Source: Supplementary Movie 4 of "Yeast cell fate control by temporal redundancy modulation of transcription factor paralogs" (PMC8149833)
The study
The budding yeast transcription factors Msn2 and Msn4 are gene duplicates already known to move between cytoplasm and nucleus during stress. The authors film fluorescently tagged versions in single living cells, ask how the timing of the two relates to target genes and stress survival, and look at related proteins in other yeast species.

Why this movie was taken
It is part of the comparison between species. The cells are the fission yeast Schizosaccharomyces pombe (972h- background), a distant relative that did not undergo the whole-genome duplication. Their Msn2/4 ortholog, Hsr1, a regulator of the oxidative stress response, is fused to CFP; the single grey channel shows Hsr1-CFP (brighter means more signal). Cells are under 0.25 mM hydrogen peroxide; when it was added relative to the first frame is not stated. 100× objective, 30 °C, EMM2 medium. The movie covers 300 min in 151 frames, about one every 2 min. Scale bar 5 µm. No clock is printed.

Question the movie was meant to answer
How is Hsr1-CFP distributed within individual cells under oxidative stress, and does this distribution change over time?

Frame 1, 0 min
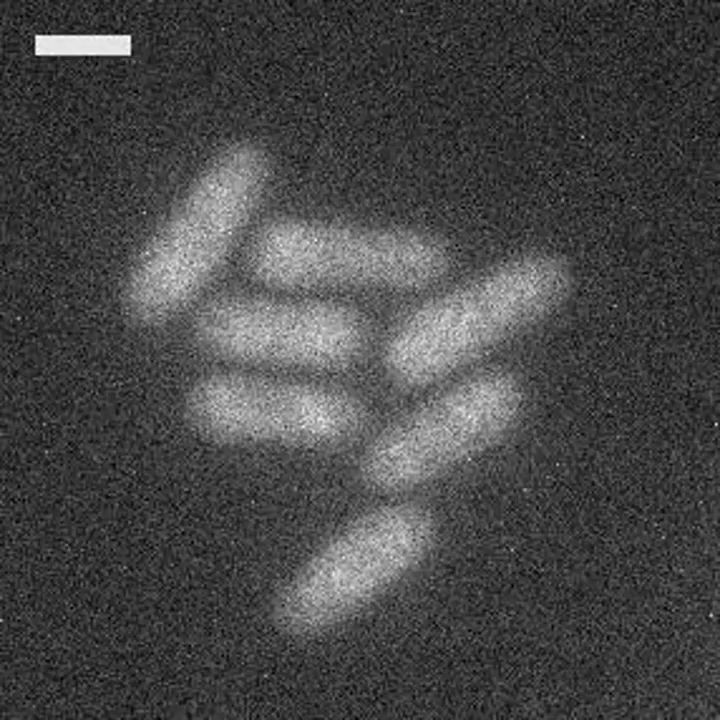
Seven rod-shaped fission yeast cells, about 9-11 µm long, each carry Hsr1 fused to CFP, so the signal reports where this zinc-finger transcription factor sits and, less directly, how much there is. Hsr1 can act on promoters only inside the nucleus, a roughly 2-3 µm compartment held near mid-cell during interphase. From other work, peroxide in S. pombe is sensed through the Sty1 MAP kinase with Atf1 and through Pap1, and Hsr1 belongs to this network and is itself induced by peroxide. Mild peroxide can therefore test two things: whether Hsr1 moves into the nucleus, and whether its level rises. Following single cells shows whether they respond in step, once, or repeatedly.

At this moment Hsr1 shows no clear nuclear enrichment: each rod is filled by weak, diffuse signal, without a consistent bright disc at its centre. One cell has a modest brighter patch in one half, which could be local enrichment, perhaps in an off-centre nucleus, but is barely above the noise. The pool therefore looks evenly spread or mainly cytoplasmic, as expected before a response has developed, although the time of peroxide addition is unknown. Autofluorescence could contribute to so faint a signal, so true Hsr1 abundance is uncertain.

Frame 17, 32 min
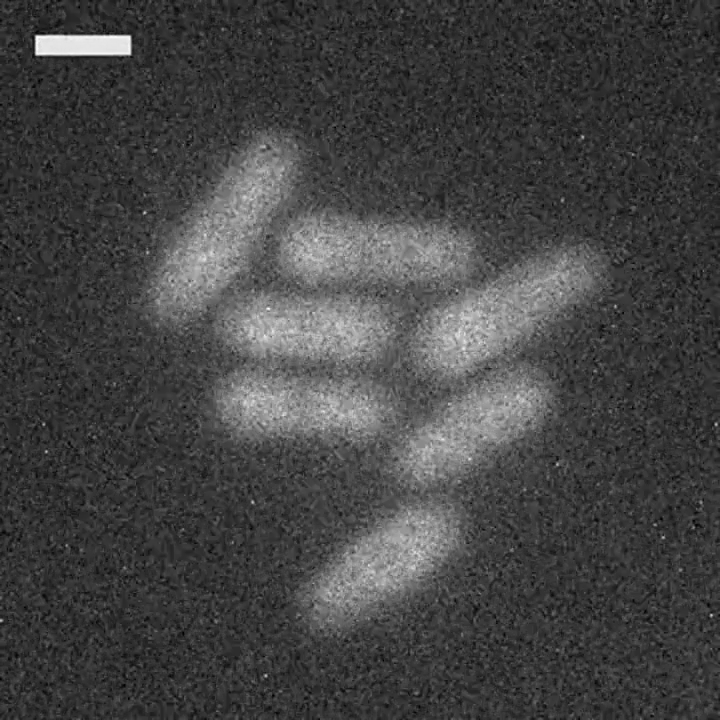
Hsr1 has not visibly responded over these 32 minutes: in all seven cells the CFP stays weak and spread along the rod, with no persistent mid-cell disc and no rise in brightness beyond frame-to-frame noise. In other work Pap1 enters the nucleus within about 5 minutes of low peroxide, below 0.2 mM, but is delayed for 30-45 minutes above 1 mM (PMC3934961). If Hsr1 behaved like Pap1 at low dose, a fast, strong relocation would probably have shown by now in cells already exposed. Either peroxide had not yet reached them, or it acted before filming, or Hsr1 is on a slower route, perhaps needing new synthesis and CFP maturation, or Hsr1 does not relocate; a small nuclear shift could also be lost in the faint signal.

One cell does show a repeated pattern: two broad, slightly brighter zones flank a dimmer middle. This weakens my earlier idea of a single off-centre nucleus. Two daughter nuclei before cell separation is one possibility, and uneven cytoplasm another; without a nuclear marker or visible septum, neither can be chosen.

Two of the longer rods lengthen by roughly 0.3-0.4 µm, close to the limit set by their blurred ends, so slow tip growth is probably continuing in at least these cells.

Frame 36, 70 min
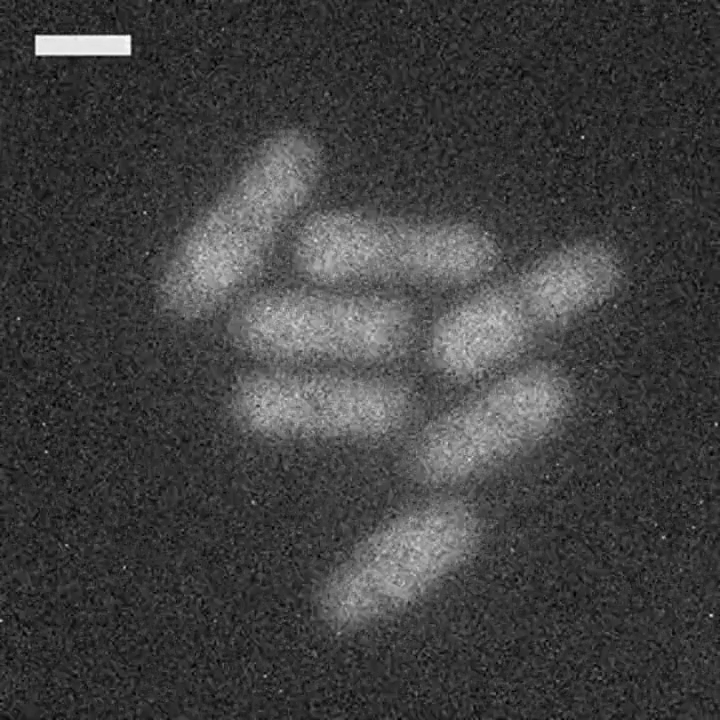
One cell is dividing while Hsr1 stays diffuse. A narrow, dim waist deepens across its middle from about 60 min, is clear by 64 min, and by 70 min marks off two short, rounded daughters that still lie end to end. Fission yeast divide by ring constriction and septum growth, then digest the primary septum so the daughters come apart; a waist that forms within about ten minutes with the halves still aligned fits septum completion before that last step, so mitosis was probably over before it showed. Both halves keep diffuse Hsr1. The uppermost horizontal rod is beginning to dim at its middle by 66-70 min and may be next.

The cell with two brighter zones has not split, and its pattern has become less distinct, so uneven cytoplasm now seems likelier than two daughter nuclei.

No cell shows a lasting nuclear disc or a clear rise in CFP. Peroxide often delays mitotic entry in S. pombe, but a cell already past mitosis could still divide, so this division does not show whether peroxide has arrived.

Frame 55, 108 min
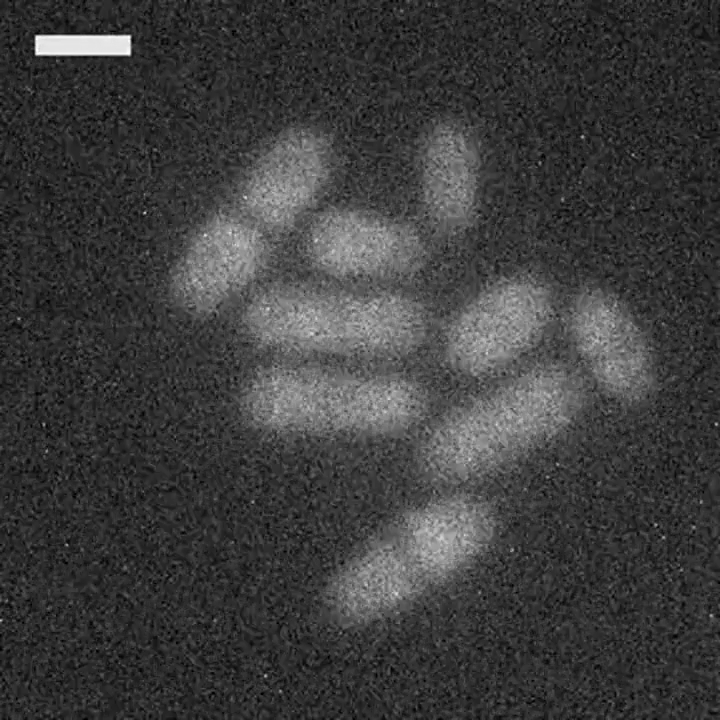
The colony is moving through cytokinesis, with no sign of an Hsr1 response. Three more cells develop a dim waist: the uppermost horizontal one by about 74-76 min, the upper-left cell by 88-96 min and the lowest by 102-108 min.

The final release is abrupt. The first pair's daughters stay end to end through 92 min, then one has pivoted away by 94 min, a single frame later. The second pair is still aligned at 98 min, has hinged apart at 100 min and is almost perpendicular by 108 min. Both took about half an hour from visible waist to release. In other work, once the septum begins to be degraded, turgor makes the new cell ends pop out within a few minutes (PMC8797179), which probably explains the swing if some wall still joins one side.

Hsr1 remains diffuse in parents and daughters, with no lasting nuclear disc or general rise. The later divisions probably began mitosis after filming started, arguing against a strong early peroxide block, though not against mild or later exposure.

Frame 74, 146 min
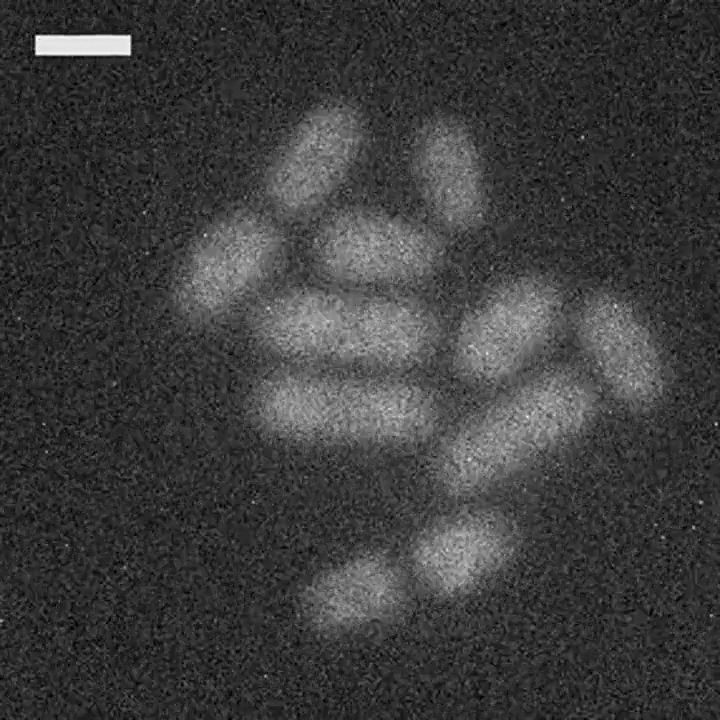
The two remaining waisted cells complete separation, while Hsr1 remains diffuse. The upper-left daughters are joined through 120 min and have a clear gap by about 128 min. The lowest pair stays aligned until 128 min, hinges by 134 min and is apart by 140 min. From visible waist to release each took roughly half an hour, much like the first pair, so septum completion and digestion show no obvious slowing. Four of the seven founders have now produced daughters, giving eleven cells.

The three long rods remain unseparated, with little clear lengthening. A peroxide-induced delay before mitosis is possible, but so is ordinary asynchrony; the dim middle in the upper of the two parallel rods is too faint to call a septum.

No cell gains a lasting nuclear disc or a clear rise in CFP. The lowest pair's inner daughter stays brighter than its sister throughout its volume, which could be unequal Hsr1 but also a difference in focus, and is not nuclear accumulation.

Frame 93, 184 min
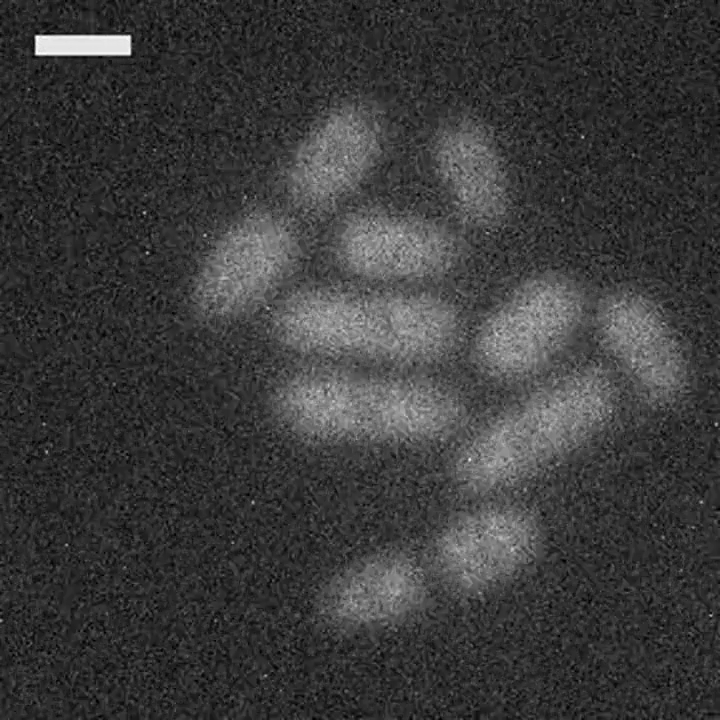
Division and visible cell growth have both paused, while Hsr1 remains diffuse. No new pair separates in these 38 minutes, so the count stays at eleven, and neither the long rods (still about 10 µm) nor the short daughters lengthen measurably. Unstressed fission yeast in minimal medium would usually add roughly a micrometre in this time. In other work, Sty1 activation disperses the Cdc42 machinery that directs tip growth, so peroxide may be holding these cells in slow interphase. Nutrient limitation or light damage from repeated CFP excitation could do the same, and blurred cell ends could hide small gains.

The parallel rods show only faint, shifting dim zones mid-cell, with no lasting waist, so there is still no evidence of a septum. No cell gains a persistent nuclear disc or brighter CFP. If peroxide is slowing growth, it does so without detectable Hsr1 accumulation. The lowest pair's brightness difference has narrowed, making unequal inheritance less convincing.

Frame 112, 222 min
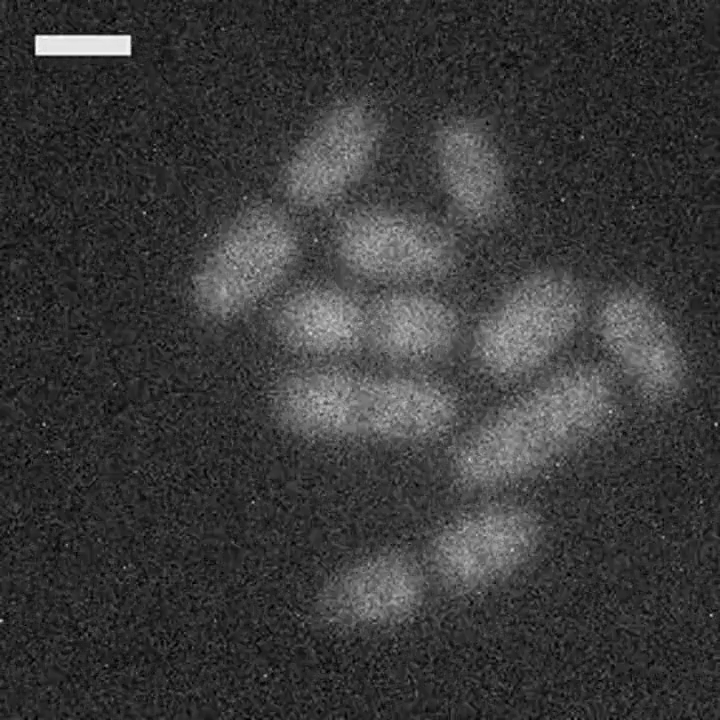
The upper of the two parallel rods reaches late cytokinesis, so the colony is not fully arrested. Its middle is barely dimmer than its halves through 196 min. A waist is distinct by 204 min, and by 222 min a dark gap separates two short, rounded daughters. They remain end to end, so the wall may still link them. Mitosis in this cell probably came well after filming began, which argues against a lasting mitotic block.

The faint mid-cell dimming around 184 min may have been an early septum, and fission yeast normally stop elongating through mitosis and septation, so this rod's constant length of about 9.5 µm need not mean stress. Its older relatives give clearer evidence: the daughters released before about 125 min still measure about 6 µm and have not lengthened, so cell-cycle events continue in one founder while tip growth in the newborn cells stays close to a halt. Peroxide, nutrients or excitation light could each hold it there. The lower rod's dim middle remains ambiguous.

Hsr1 stays diffuse overall. The new daughters have somewhat brighter centres, but short, rounded cells would look similar without nuclear import.

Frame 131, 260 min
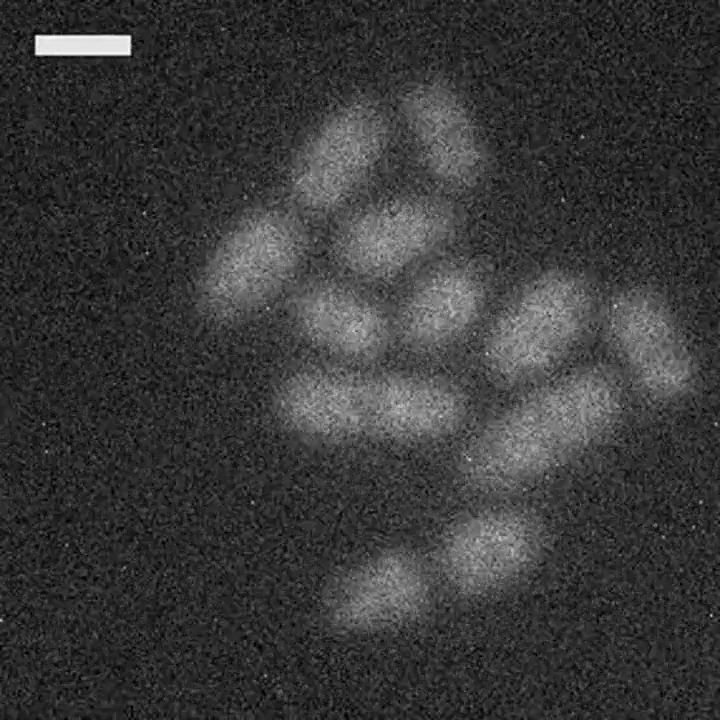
The newest sister pair completes separation and, in doing so, pushes on its neighbours, while Hsr1 stays diffuse. The two daughters remain aligned through 248 min, hinge into a shallow V by 254 min and open further by 260 min. The cell above them tilts in the same step and the uppermost right cell shifts away, so the released turgor-driven bend probably transmits force through this packed group. The colony now has twelve cells.

From distinct waist to release this pair took nearly 50 min, against roughly half an hour for earlier ones. Septum digestion may be slower under peroxide, but neighbours resisting the hinge, or ordinary variation, would also fit a single case.

The lower parallel rod keeps a faint dim middle without a clear waist, and the long diagonal rod is still undivided. The brighter centres of the new daughters have not strengthened into nuclear discs, favouring cell shape over Hsr1 import. No cell shows a sustained CFP rise.

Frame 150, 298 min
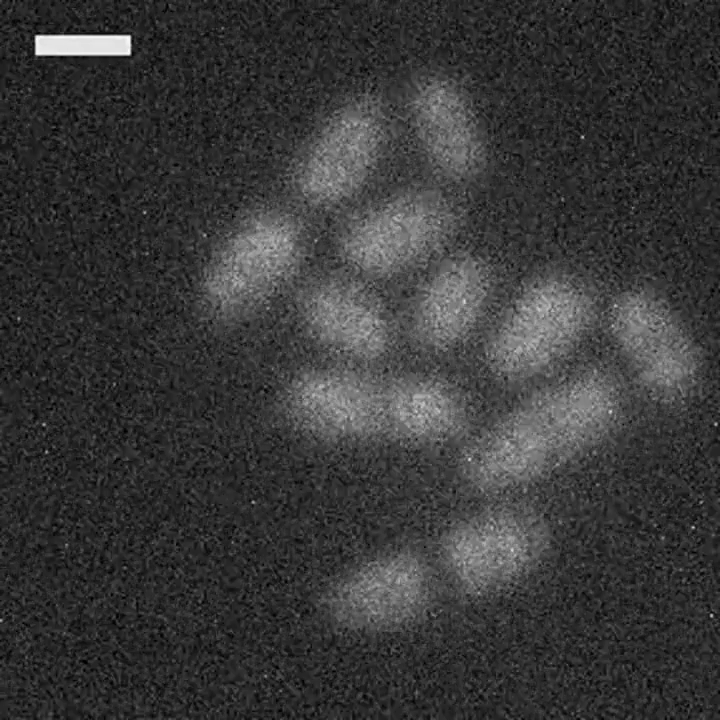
The lower parallel rod is probably septating, the sixth of the seven founders to do so, but slowly. Its faint mid-cell dimming deepens from about 264 to 276 min into a waist and then holds, shallower than the waists of the other five, and by 298 min two compartments lie end to end. They have not hinged apart, so the count stays at twelve. The persistent dim middle at 260 min was therefore probably an early septum. The newest sisters keep opening their V, mostly by 280 min, as one daughter swings steeper, consistent with release of the remaining wall link. The long diagonal rod is undivided, though its middle has dimmed a little since about 265 min. The older daughters still do not lengthen.

Hsr1 still shows no convincing relocation. The compartment of the dividing rod next to the diagonal rod has a compact brighter centre that recurs through most of this interval, typically about a tenth brighter than its sister and varying from frame to frame. A weak nuclear pool could look like this, but so would a shorter, rounder compartment or a slight tilt in focus, and no nuclear marker can decide.

Over five hours, then, divisions continue without a strong nuclear Hsr1 pool or obvious CFP rise. A weak, brief or pre-filming response remains possible.

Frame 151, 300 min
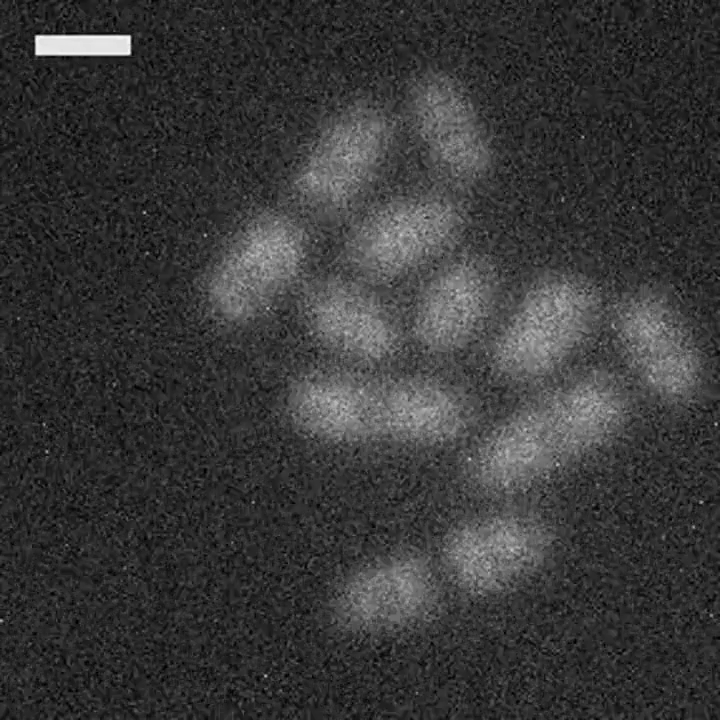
Hsr1 shows no new response in these last two minutes. The compact bright centre in one compartment of the dividing lower parallel rod is not distinct in this frame, and its sister compartment is now about as bright. That difference was small and had flickered before, so one dimmer frame does not show that Hsr1 left a nucleus. Compartment shape, focus or noise remain likelier than import and export, though a weak nuclear pool cannot be ruled out.

That rod keeps its waist, and its compartments still lie end to end, so the septum has probably not been digested through and the count ends at twelve. The long diagonal rod has a slightly dimmer middle between two brighter halves. The dimming has built up gradually over about the last half hour and now resembles the faint early stage seen in the lower parallel rod, so it may be an early septum in the last undivided founder, but a similar shallow dip in this cell near 200-230 min faded again.

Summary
Hsr1 can act on promoters only inside the nucleus. From other work, peroxide signals through Sty1-Atf1 and Pap1, a network that includes Hsr1, and can induce Hsr1. In this movie Hsr1-CFP stayed weak and diffuse while the cells kept dividing. All seven founders were undivided rods without a clear waist at 0 min. The first waist was distinct by about 64 min, and three more followed by about 108 min. These four pairs separated between about 94 and 134 min, each about half an hour after its waist, giving eleven cells. Three of them swung apart within a single 2 min frame or so, as expected when septum digestion lets turgor bulge the new ends; the upper-left pair parted almost in line. A lull followed, then the upper parallel rod cleaved by 222 min and its daughters hinged apart at about 252 min, pushing their neighbours. The lower parallel rod had a shallow waist from about 276 min but had not separated at 300 min, when the long diagonal founder looked faintly two-lobed, possibly an early septum. No strong nuclear pool formed, and the signal did not rise; it fell by about a quarter, mostly in the first 160 min.

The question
Hsr1-CFP was spread through each cell body, and I saw no sustained relocation over 300 min. In the undivided rods the mid-cell signal stayed level with the rest of the cell: a nuclear excess of about a fifth would have stood out from single-frame noise, and no frame reached it. By contrast, in this study's budding yeast movie Msn2-CFP gathers into an obvious nuclear spot within about 20 min of a glucose drop. The one recurring exception here is a modestly brighter centre in one compartment of the dividing lower parallel rod late on, about a tenth above its sister, which cell shape or focus could explain. The movie answers the question largely: it argues against strong, lasting nuclear accumulation or repeated large pulses. It cannot exclude a weak shift, import shorter than the frame interval, or a response completed before filming, because the time of peroxide addition is unknown. With no nuclear marker or untagged control, equal nuclear and cytoplasmic Hsr1 cannot be told from autofluorescence.

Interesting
1. Cells septate when short. The five completed divisions came at about 9.4-11.2 µm, whereas unstressed wild-type cells divide near 14 µm (PMC6946801, rich medium). Constitutively active Sty1 signalling shortens cells at division (same paper), but long-term growth in 1 mM peroxide left cell length unchanged while low glucose reduced it (PMC13008265), so nutrient limitation or strain and medium may matter more than peroxide. Fairly sure of the length, which depends on the scale bar and blurred ends; unsure of the cause. Test with calcofluor staining, with and without peroxide, in wild type and *sty1Δ*.

2. Daughters do not measurably lengthen and none divides again. The six I could measure best stayed near 5.6-6.4 µm from about 144 min to the end, up to about 200 min after release, although some founders had lengthened by 0.4-0.7 µm early on. Tip growth may be restrained, as Sty1 activation can do by dispersing the Cdc42 module (PMC5106388), while cells already near division finish. Sure growth is very slow; peroxide, excitation light and nutrient limitation are all possible causes. Test with peroxide-free and low-light controls while imaging Cdc42 activity.

3. The CFP signal falls by about 25%, mostly by 160 min, then levels off. The cell-free background falls by nearly the same fraction on the same course, so a shared cause such as fading illumination or bleaching of medium and CFP is likelier than Hsr1 loss. Against that background the cell signal is almost flat, which leaves little room for strong induction. Sure it dims; unsure why. Test with untagged cells, fewer exposures and immunoblots.

